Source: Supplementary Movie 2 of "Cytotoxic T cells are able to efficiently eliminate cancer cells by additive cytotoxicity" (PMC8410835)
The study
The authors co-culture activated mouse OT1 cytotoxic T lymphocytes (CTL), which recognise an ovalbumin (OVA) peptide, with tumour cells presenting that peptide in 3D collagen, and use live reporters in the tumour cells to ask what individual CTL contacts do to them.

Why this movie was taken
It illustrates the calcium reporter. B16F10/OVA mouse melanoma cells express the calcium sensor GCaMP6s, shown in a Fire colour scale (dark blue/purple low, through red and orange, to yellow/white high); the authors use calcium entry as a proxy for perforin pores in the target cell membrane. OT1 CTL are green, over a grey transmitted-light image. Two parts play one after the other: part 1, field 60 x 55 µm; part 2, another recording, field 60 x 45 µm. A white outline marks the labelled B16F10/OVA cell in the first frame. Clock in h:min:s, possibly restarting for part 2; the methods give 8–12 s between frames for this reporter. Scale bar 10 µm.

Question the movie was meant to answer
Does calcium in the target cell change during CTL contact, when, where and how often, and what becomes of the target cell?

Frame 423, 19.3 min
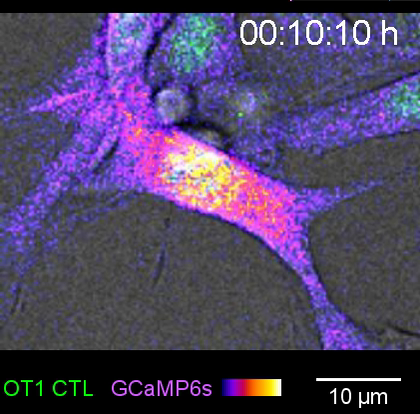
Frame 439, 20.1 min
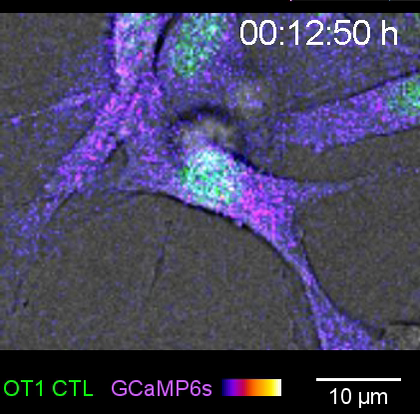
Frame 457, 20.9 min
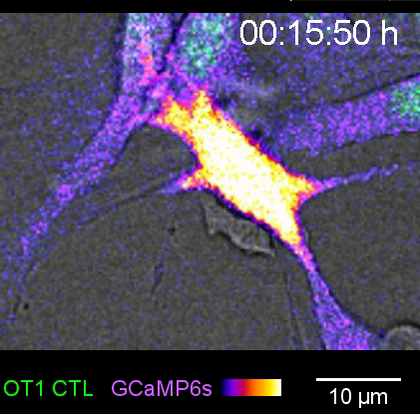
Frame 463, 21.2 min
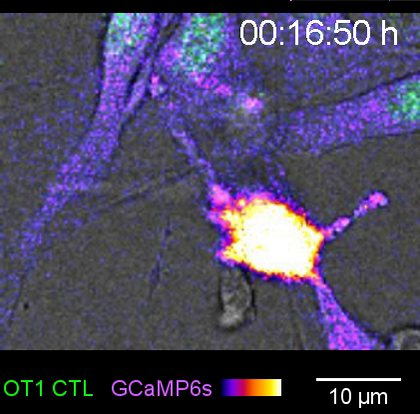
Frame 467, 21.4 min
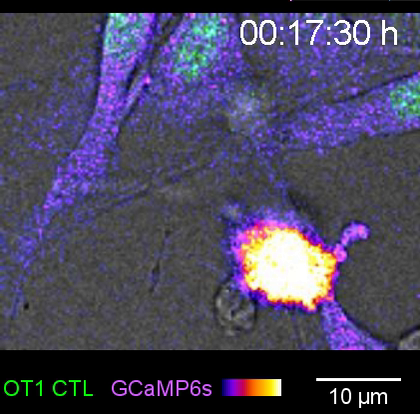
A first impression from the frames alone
Calcium events shorten before the surge that never clears. Seen: the fifth rise (10:00) needs about 90 s to reach near rest. The sixth (11:40) is mostly down in about 50 s, the seventh (13:10) near rest in about 40 s, and the eighth (14:00) is smaller and gone in about 20 s. The ninth then climbs over about 40 s and stays high to the end. If repair were steadily wearing out, recovery should slow from hit to hit; here it seems to speed up and then fail suddenly. Inference: repair may be primed by earlier hits, each hit may be smaller as granules or stores run down, or the ninth surge may arise by another mechanism or from a fresh CTL. This weakens the simple 'additive damage exhausts repair' reading. One cell and 10 s sampling make it only a lead.

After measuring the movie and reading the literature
Calcium hits weaken before the fatal surge
In one melanoma cell under killer T cell attack, the last two brief calcium pulses before death were more local, weaker away from the nucleus and shorter-looking, and then a slower-rising calcium surge began that did not clear and ended in blebbing death; whether repair got faster cannot be told.

First, what is missing: this is one cell, at 10 s per frame, in a colour-coded display. No test here separates the size of a hit from the speed of repair, and the pattern did not repeat in the one other movie I could measure (0 of 1).

The question is whether a tumour cell repairs membrane holes faster with each killer T cell hit and then fails suddenly. I rebuilt the calcium signal from the colour scale. The pulses are several-fold over rest and real.

Seen: the last four brief pulses get shorter against a fixed level, 60, 50, 30 and 10 s (3 of 3 steps). In the same cytoplasm their peaks are 139, 148, 80 and 34, falling in 2 of 3 steps, and the last one hardly reaches the far end of the cell. A weaker pulse crosses a fixed colour sooner even if recovery is unchanged.

The decay constant is fairer, and it is mixed. On the east side it is 29 s in events 1 and 4, then 24, 21, 16 and 23 s; it shortens in 2 of 3 late steps and reverses in the pulse that looked briefest. Against my reading, the west side (19, 14, 8, 5 s), the perinuclear region and the whole body do shorten, even at matched levels. Near the nucleus the display saturates, so I cannot show that those pulses were smaller there. Dilution of a local signal into the rest of the cell could reconcile these, but that is untested.

The final surge looks different: it climbs over about 50 s, against one frame for each of events 1 and 4-8, as the left side of the cell retracts, and rounding and blebbing follow. A T cell lies along the lower edge then; it is unlabelled, so fresh or returning cannot be told. A hit and a dying-phase failure both remain possible.

A calcium tail is not a repair clock: it mixes leak, pumping and sensor behaviour, and a pulse can rise and decay within 15 s. So the trace does not weaken additive damage, which the authors estimate to last about an hour.

The paper gives event lengths, counts and intervals and says hit strength and repair may vary; I found no analysis by hit order in what I read, though Figs 3, 4 and 6 and some supplementary panels were read only as legends. Faster resealing after repeated wounds is known in mechanically wounded cells.

Verdict: shorter-looking pulses confirmed in one cell; weaker and more local pulses are the likelier reason (about 55%); faster repair is not shown and not excluded.

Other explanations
1. Faster membrane repair primed by earlier hits, about 15%. For: tau 29, 29, then 24, 21, 16 s; west, perinuclear and whole-body measures shorten; facilitated resealing is known. Against: event 8 returns to 23 s in the east cytoplasm; hit size is uncontrolled; 0 of 1 other movie repeats it.
2. Faster calcium clearance or sensor nonlinearity (smaller peaks look briefer), about 12%. For: the tail outlasts the rise. Against: event 7 is faster at matched level. Untested.
3. Sampling, focus and cell movement as the whole cause, about 13%. For: 10 s frames, shifts of up to 9 s, small neighbour flashes in peak frames, cell edge leaving the west ROI; a pulse can rise and decay within 15 s. Against: the cytoplasmic amplitude drop is far above noise.
4. Other or mixed, about 5%.
Separate question, the final surge: a T cell is at the lower left from 13:30 and along the lower edge at 15:30-15:50. It is unlabelled, so a fresh T cell and the first one passing beneath cannot be told apart. A dying-phase loss of membrane or store control is equally possible; the slow ramp and retraction fit it.

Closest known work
PMC5769656 (Togo 2017, opened, passages), nearest: repeated wounds in one cell reseal faster than the first, and faster resealing of a second wound reduced calcium influx. Same: faster recovery and smaller influx on repeated injury. Differs: mechanical wounds, resealing assayed, no T cells, no terminal surge. Left as new: only a one-cell example of weakening perforin-type calcium pulses before a slow final surge.
PMC8410835 (source, opened): same movie, no analysis by hit order found.
PMC9288431 and PMC13396504 (not opened; search listing only): ESCRT and cholesterol-dependent repair of T cell damage.

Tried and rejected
Display clipping as the whole cause: cytoplasmic peaks of events 5-8 lie below the limit, but the nucleus is saturated, so nuclear values are used only below saturation. Held annotation frames 408-418 removed. Automatic nucleus tracking failed in bright frames and was not used. Events 2 and 3 overlap others and their decays were not interpreted. The west ROI gives shortening taus (19, 14, 8, 5 s) but receives little signal in events 7-8 and loses the cell edge from 14:50; it is reported as counter-evidence, not discarded. One script stopped with an error in a last, unused step.

